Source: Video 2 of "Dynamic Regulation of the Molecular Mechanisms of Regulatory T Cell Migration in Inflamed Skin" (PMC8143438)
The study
The authors use multiphoton intravital microscopy of flank skin in living, anaesthetised Foxp3-GFP mice to study how regulatory T cells (Tregs) behave in the dermis, and test the part played by RGD-binding integrins and PI3K p110δ signalling.

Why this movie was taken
It is part of the basic description of Tregs during contact sensitivity, with no inhibitor given. Mice were sensitised with oxazolone on the back, then challenged on the flank 5 to 7 days later. After a title card, single-panel clips are shown in sequence: untreated skin, then 24 h, 48 h, 72 h and 6 days after challenge. Tregs are green (GFP), dermal collagen is blue (second harmonic signal) and hair follicles are yellow. Coloured lines are computed tracks of Treg paths; the meaning of the track colours is not stated. Images were taken every 60 s, about 30 min per clip, from stacks with 2 µm steps to 100-150 µm depth. Scale bar 40 µm.

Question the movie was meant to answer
How do the number, position and movement of dermal Tregs compare between untreated skin and each time after challenge?

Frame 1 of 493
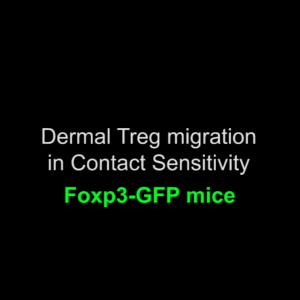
The system is the dermis of a living mouse and the regulatory T cells that patrol it. Tregs are CD4 T cells governed by the transcription factor Foxp3, so GFP driven with Foxp3 marks them. They share the dermis with fibrillar collagen, seen by its second harmonic signal, and with hair follicles, around which skin Tregs are known to gather at rest. In other work, Tregs restrain effector T cells through IL-10, CTLA-4 and competition for IL-2, and they crawl through the matrix by actin-driven protrusion, with or without integrin grip depending on the tissue.

Oxazolone is a hapten: it modifies skin proteins, and sensitisation primes T cells in draining lymph nodes. Challenge on the flank recalls those cells, and the resulting inflammation should bring in leukocytes, Tregs among them, and alter chemokines, adhesion ligands and matrix. The clips ask whether Treg number, position and crawling change from untreated skin through 24, 48 and 72 h to 6 days, giving the baseline for later tests of RGD-binding integrins and PI3K p110δ.

This frame is only the title card, naming dermal Treg migration in Foxp3-GFP mice. It shows no tissue, so the state of the skin cannot yet be judged.

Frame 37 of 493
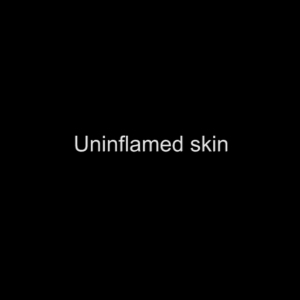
The resting dermis comes next, but no tissue has been shown yet: this card only names the first condition, uninflamed skin, so nothing can be said so far about how its Tregs behave.

The condition matters because skin holds a standing Treg population without any challenge. In other work, these resident cells are mostly memory-like, sit close to hair follicles, and support follicle stem cells as well as local tolerance. With no hapten recall response, inflammatory chemokines and newly induced adhesion ligands should be low, so the Tregs would probably stay near their niches and crawl little, though that is an expectation for the clip to test. Later gains in Treg number could come from recruitment out of blood or from local division, and gains in movement from newly arrived cells or from residents being activated; this baseline is what those changes must be measured against.

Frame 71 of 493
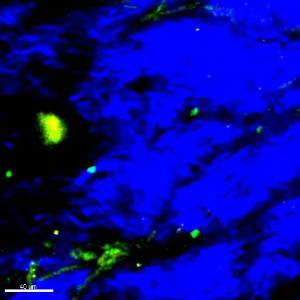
The resting dermis holds a sparse standing Treg population: only about five compact GFP-positive cells lie in this field, each roughly 5-8 µm across. Their rounded to slightly angular outlines, without long protrusions, suit cells that are not strongly polarised for crawling, but one time point cannot show whether they move.

Two Tregs lie around 50 µm from the hair follicle, one of them at the edge of the collagen bordering its collagen-poor surroundings. The others are much farther out, mostly in or beside gaps between dense collagen bundles. The expected follicle niche is therefore only partly supported here, and these gaps may offer routes or resting spaces with less steric resistance.

The larger, grainy, branching structures in the collagen-poor tracts share the follicle's mixed emission, so they are probably autofluorescent tissue such as follicle parts or vessel-associated cells, and I would not count them as Tregs.

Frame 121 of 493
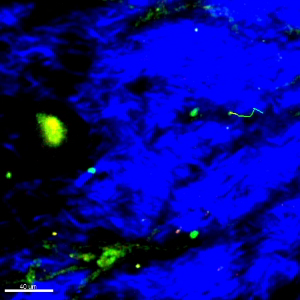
Resting Tregs are not uniformly idle: one crawls while the other four stay within about a cell diameter of where they began. The roaming cell first shifts a few micrometres away from its neighbour, then reverses, turns sharply and heads toward it. Its winding path totals roughly 40 µm in about 25 min, an average near 1.6 µm/min, with most of the distance made in one stretch at about 2-2.5 µm/min before it almost stops. The stationary cells and fixed collagen show this is real crawling and not tissue drift.

The later part of its route follows a collagen-poor gap between dense bundles, which supports the earlier idea that such spaces are easier to pass, though with a single cell it could be chance. It probably moves by actin protrusion, and the frames cannot tell whether integrins grip. Its GFP dims strongly once it is in the gap, probably because it thins or leaves the best-imaged depth.

The four others, including both nearest the follicle, only change outline slightly, as expected of cells probably retained in local niches.

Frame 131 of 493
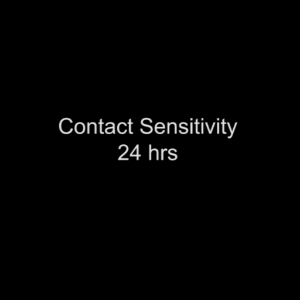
The skin now moves from rest to 24 h after oxazolone challenge, but this card shows no tissue, so the Treg response cannot yet be judged.

In other work on contact sensitivity, 24 h falls within the effector phase: recalled T cells and neutrophils enter the skin, keratinocytes and endothelium release chemokines and display selectins and ICAM-1, and leaky vessels swell the dermis. Leaked plasma also brings fibronectin and vitronectin, RGD-containing ligands that could give Tregs new grip.

Two responses could therefore come apart. Resident Tregs may start crawling within hours of activation, whereas a rise in number needs entry from blood or division and may lag. More moving cells at a density near the resting five would favour activation of residents, and many more cells would favour recruitment. The next clip probably shows a different field, so small differences in count would mean little.

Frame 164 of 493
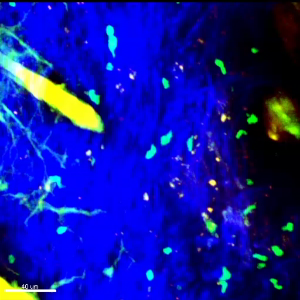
Tregs have accumulated in the challenged dermis by 24 h: roughly 25-30 compact GFP-positive cells lie in this field, against about five at rest. Although fields differ, a gain this large favours recruitment from blood, since local division alone would need over two rounds within a day. Newly induced Foxp3 could also contribute.

Many Tregs are now elongated, bent or lobed, up to about 14 µm long, suggesting polarisation for crawling or squeezing through matrix, but a single time point cannot show movement.

The cells are spread widely, with a partial follicle association. One lies against a follicle shaft. Others gather along and inside the rim of a collagen-poor zone that surrounds a second, partly imaged follicle, two of them within about 20 µm of its shaft. That zone is therefore probably perifollicular tissue and not just swollen dermis. The rest sit among dense collagen away from any shaft, so Tregs are not confined to the follicles.

The branching, fibrous structures are too extended for Tregs and may be autofluorescent stroma or dendritic cells. The small mixed-emission granules could belong to infiltrating phagocytes, but nothing here identifies them.

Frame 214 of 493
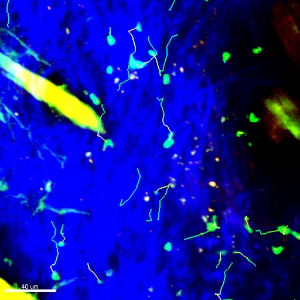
At 24 h many more Tregs crawl than at rest: about 60% leave their starting place within 25 min, versus one of five, so both number and motility have risen. The fastest winds through dense collagen for roughly 70 µm in about 12 min, near 6 µm/min, and other long paths run 35-60 µm in about 15 min, or 2-4 µm/min. The resting roamer managed about 2.5 µm/min at best. The crawlers round up, stretch and turn sharply, as probably expected of cells searching by actin protrusion.

Many long paths cross dense collagen, often along its fibre direction, which weakens my earlier idea that gaps are the easier routes. Fibres may guide the cells, with or without integrin grip; in other work Th1 cells in inflamed dermis follow collagen fibres using αV integrins and RGD ligands (PMC7393769).

Residence and patrol coexist. The Tregs closest to the two follicle shafts mostly stay, including two in the collagen-poor zone, while another rounds a shaft's tip and moves off. Two crawlers stop against other, nearly stationary Tregs, which may reflect shared chemokine or antigen-presenting cells, or chance. The branching structures and most granules stay put, so drift cannot explain the movement. No entry from blood is visible.

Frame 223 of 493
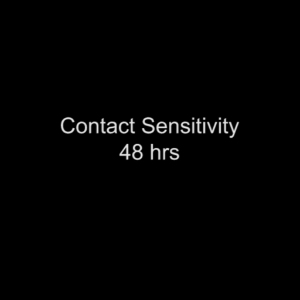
The challenged skin now passes from 24 to 48 h, but this card shows no tissue, so it cannot yet say whether the Treg response grows, holds or fades.

In other work with oxazolone on flank skin, inflammation after a single challenge peaks near 24 h and the initial response has subsided by about 48 h (PMC12206477), while suppression by Tregs through IL-10 and competition for IL-2 helps limit the reaction. The Treg response need not follow that course, and number and motility could now separate. Continued entry or local division would raise the count above 25-30. Tregs that settle beside antigen-presenting cells or follicles would slow down even if they stay numerous, and fading chemokine signals could also quiet them. If more than half still crawl, the drive to patrol probably outlasts the peak of inflammation. The next clip probably shows another field, so only clear differences will count.

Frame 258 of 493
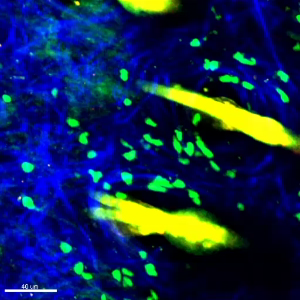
Tregs have become denser still by 48 h: about 45-50 GFP-positive cells lie in this field, roughly twice the 24 h count. Continued recruitment probably contributes, but local division is now also plausible, and the touching pairs and clumps could be daughters, contacts around a shared antigen-presenting cell, or overlap in depth. Three follicles cross this field, so part of the gain may reflect where it was taken.

The Tregs now show a clearer perifollicular pattern. Many crowd the dermis between two follicles, several within about 10-20 µm of a shaft, mostly outside the dark sleeve that is probably unlabelled follicle epithelium. Follicle-derived chemokines could hold or draw them there, as in other work on skin Tregs. Others remain scattered in dense collagen.

Shape differs by place: many cells between the follicles are stretched, up to about 18 µm, often roughly along the follicle axis, while those in dense collagen are rounder. This suggests polarised crawling or confinement by aligned tissue, but a single time point cannot show movement.

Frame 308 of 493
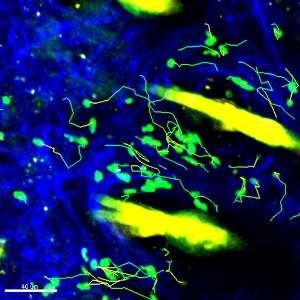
At 48 h the Tregs remain strongly motile as well as numerous: well over half crawl, so the drive to patrol outlasts the first day. The fastest cover about 60 µm in roughly 15 min, near 4 µm/min, and follicles and collagen hold still, which rules out drift.

Crowding around follicles is therefore dynamic. One Treg skirts the upper follicle's tip and heads out into collagen, while another passes the same tip and turns into the crowd between the shafts. There, cells loop, reverse and cross each other's paths, as does the lower group. Such confined searching probably keeps them near local chemokine or antigen-presenting cells while letting them contact many targets.

A clump beside the lower follicle persists, shifting shape, perhaps held by shared contacts; no division is evident. The elongated cells noted earlier do include crawlers. Long paths now run mainly through the sparser perifollicular collagen, while several Tregs in dense collagen barely move, so collagen density alone does not set speed.

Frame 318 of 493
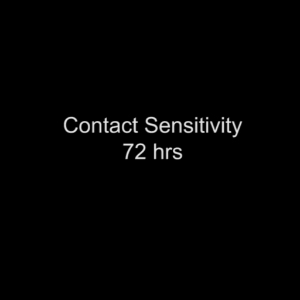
The challenged skin now passes from 48 to 72 h, but this card shows no tissue, so whether the Tregs stay numerous and motile cannot yet be judged.

In other work on contact sensitivity, swelling and effector activity usually peak within the first two days and then wane as hapten is cleared and Tregs and other regulators take hold. Number and movement need not fall together. Tregs that have already entered can persist on local IL-2 and antigen, so the count may stay near 45-50 even if entry from blood slows. Crawling could quiet sooner if chemokines and newly exposed matrix ligands fade, or if Tregs settle into lasting contacts.

Many slow Tregs would therefore suggest retention, while few but fast ones would suggest loss by exit or death with the drive to patrol intact. A field with fewer follicles would also test whether the 48 h crowding depended on them.

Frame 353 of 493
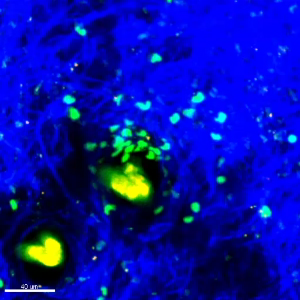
Tregs remain numerous at 72 h: about 35-40 GFP-positive cells lie in this field, nearer the 48 h count than the resting five. Because fields differ, this small shortfall does not show decline, and the high number suggests that retention, continued entry or both sustain the population.

Their placement is strikingly focal. About 12-15 Tregs pack into a patch roughly 40 µm wide on one side of a follicle, some reaching into the collagen-poor sleeve within about 10 µm of the shaft, while the neighbouring follicle has almost none close by. Being near a follicle is therefore not enough; a local source of chemokine, IL-2 or antigen-presenting cells probably makes this side attractive, though local division or a difference in imaged depth could contribute.

Several packed Tregs are elongated, about 8-12 µm long, whereas many scattered in dense collagen are rounder. That could reflect crawling or crowding, and this single time point cannot show which.

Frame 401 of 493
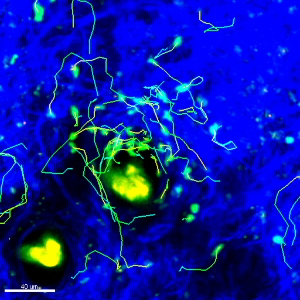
At 72 h the Tregs keep patrolling as vigorously as at 48 h, so neither number nor motility has clearly waned. Most leave their starting place, and the fastest leave winding paths of about 60-90 µm in roughly 15 min, or 4-6 µm/min. Follicles and a few still Tregs hold position, excluding drift.

The packed patch is a dynamic niche: its Tregs shuffle along the follicle margin, first crowding one side, then stretching into an arc around the outer sheath. Their elongated shapes therefore reflect crawling at least partly. Traffic around the rest of the follicle runs both ways: one Treg follows the underside and then turns up the flank toward the crowd, while others leave the sheath and head out into the collagen. The curved sheath-dermis boundary probably guides them, while local chemokine or antigen-presenting cells may keep most nearby. In other work, skin CD4 T cells clustered with antigen-presenting cells around follicles likewise keep moving and pass in and out (PMC4866325).

The neighbouring follicle still attracts almost none, which favours a local cue over a general follicle effect, although it may be imaged at a different level along its shaft. Tregs also loop and turn in dense collagen, so it does not block crawling. Integrin use remains untested, and no division is evident.

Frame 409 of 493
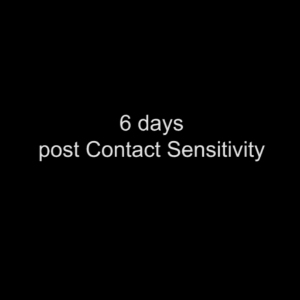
The challenged skin now jumps from 72 h to 6 days, the longest gap between challenge time points, but this card shows no tissue, so the fate of the Treg population cannot yet be judged.

In other work, contact sensitivity to a single challenge is largely resolving by this stage: hapten-modified cells have been cleared or shed, effector T cells decline, and swelling falls. Some Tregs can nevertheless persist in skin as memory-like residents, and others leave through lymphatics or die as IL-2 and antigen dwindle.

The clip can therefore separate two legacies of inflammation. A count still well above the resting five would suggest lasting retention, and continued crawling would suggest that local cues or the Tregs' own activated state outlive the acute reaction. Numerous but quiet cells, especially beside follicles, would instead suggest settling into residence. Field differences, particularly in follicle content, still limit any comparison of counts.

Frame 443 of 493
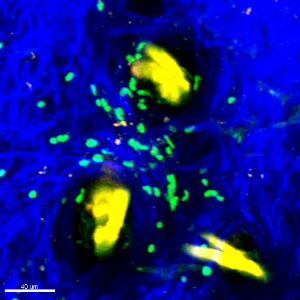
Tregs have persisted to 6 days: about 50 GFP-positive cells lie in this field, some tenfold the resting five and similar to 48 h, so the population has not contracted as the acute reaction would be expected to resolve. Retention on local IL-2 or antigen is a likely cause, though continued entry or division could replace losses, and three follicles in view may raise the count.

Most Tregs occupy the sparser collagen between two follicles, and a few lie inside the collagen-poor sleeves, within about 10 µm of a shaft. The third follicle has only a few close by, and the densest collagen is nearly empty. This again favours a local niche over a general follicle effect.

Many Tregs in the niche are elongated, while isolated ones are mostly rounder, so they have not all taken on a resting shape. A chain about 30 µm long probably comprises several touching cells, through contact, recent division or overlap in depth. Whether they still crawl cannot be told from this single time point.

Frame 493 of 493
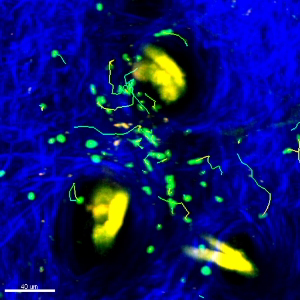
At 6 days most Tregs have settled although their number stays high: about three-quarters hold their place for the whole 25 min, whereas most moved off at 24, 48 and 72 h. A minority still patrols. The fastest cover about 60 µm in roughly 15 min, near 4 µm/min, within the range of earlier crawlers, while the tissue shifts less than a micrometre. Motility has therefore fallen mainly because fewer cells crawl, as if the drive to patrol fades before the retained population does; with one field this could be local.

The remaining crawlers mostly work near the niche. One passes a resting pair in denser collagen, turns and enters the crowd between the follicles, while another loops past the upper follicle's tip and descends into it. A third stretches along the outer sheath and rounds that follicle, again suggesting guidance by this boundary. Many Tregs around them only flex in place, including rounder, isolated ones, and may be settled residents or held by lasting contacts.

The chain also stays put. A Treg lying beside it stretches across it, comes out on the other side and crawls away, so the chain is several touching cells that a neighbour can squeeze past; no division is evident. Lingering antigen or follicle-derived chemokines could retain the population, but neither those signals nor integrin and p110δ dependence is tested here.

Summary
Regulatory T cells (Tregs), reported by Foxp3-GFP, share the dermis with collagen and hair follicles and are known from other work to restrain effector T cells. At rest (frames 71-121) about five lay in the field; four stayed near their starting points and one crawled. By 24 h after challenge (164-214) about 25-30 were present, and over half moved, the fastest near 6 µm/min, turning sharply and often following collagen fibres, while those closest to follicles mostly stayed. At 48 h (258-308) some 45-50 Tregs crowded mainly around and between follicles, and about two-thirds left their starting places. At 72 h (353-401) 35-40 remained, many packed beside one follicle yet still reshuffling along its sheath. At 6 days (443-493) about 50 persisted, but roughly three-quarters now held still and only a minority crawled. Recruitment from blood probably built the population and local cues probably held it, but neither entry nor division was seen. The Tregs therefore combined patrol with local retention, with the balance shifting toward retention by 6 days.

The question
The movie answers this partly. Treg number rose about fivefold by 24 h (71 versus 164), nearly doubled again by 48 h (258), and stayed high at 72 h (353) and 6 days (443). Position changed from sparse to widely spread at 24 h, with some cells around follicles, then focal near some follicles from 48 h. Movement rose from one roamer in five (121) to a majority at 24, 48 and 72 h (214, 308, 401), then fell to about a quarter at 6 days (493), although the fastest crawlers there still reached about 4 µm/min. The rise from rest and the later loss of crawlers are clear in these fields. Smaller differences between 24, 48 and 72 h are not, because each time is one field with different follicle content and depth, and speeds are projected in two dimensions.

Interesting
1. Neighbouring follicles differ. At 72 h Tregs packed one side of one follicle and nearly ignored another; at 6 days they again favoured one region. In other work only some follicles in mouse flank skin carry CD4 T-cell clusters, which always contain antigen-presenting cells and whose enlargement after a contact sensitizer goes with CCL5-dependent recruitment (PMC4866325). Follicles here may differ in such cells, in chemokine, or only in the level at which they were imaged. The unevenness is clear, its cause unknown. Imaging CD11c-reporter cells through the full follicle depth and blocking CCL5 could test this.

2. Number and motility separate. At 6 days Tregs were as numerous as at 48 h but mostly stationary, while the few crawlers kept near-normal speed. They may be settled residents beside recent arrivals, or one population switching off. I am confident of the behaviours in this field, not of separate subsets or that every field would agree. Photoconverting skin Tregs before challenge, then tracking both groups for longer in several fields, would distinguish these; Ki67 or EdU labelling would measure division.

3. Tissue architecture may steer Tregs more than collagen density limits them. Some crossed dense collagen along fibres, while others followed the follicle sheath, and one squeezed across a stable chain of Tregs. I am moderately sure of the alignment. Comparing track angles with local fibre and sheath orientation against randomised tracks, with and without RGD-integrin blockade, would test guidance and its need for grip.

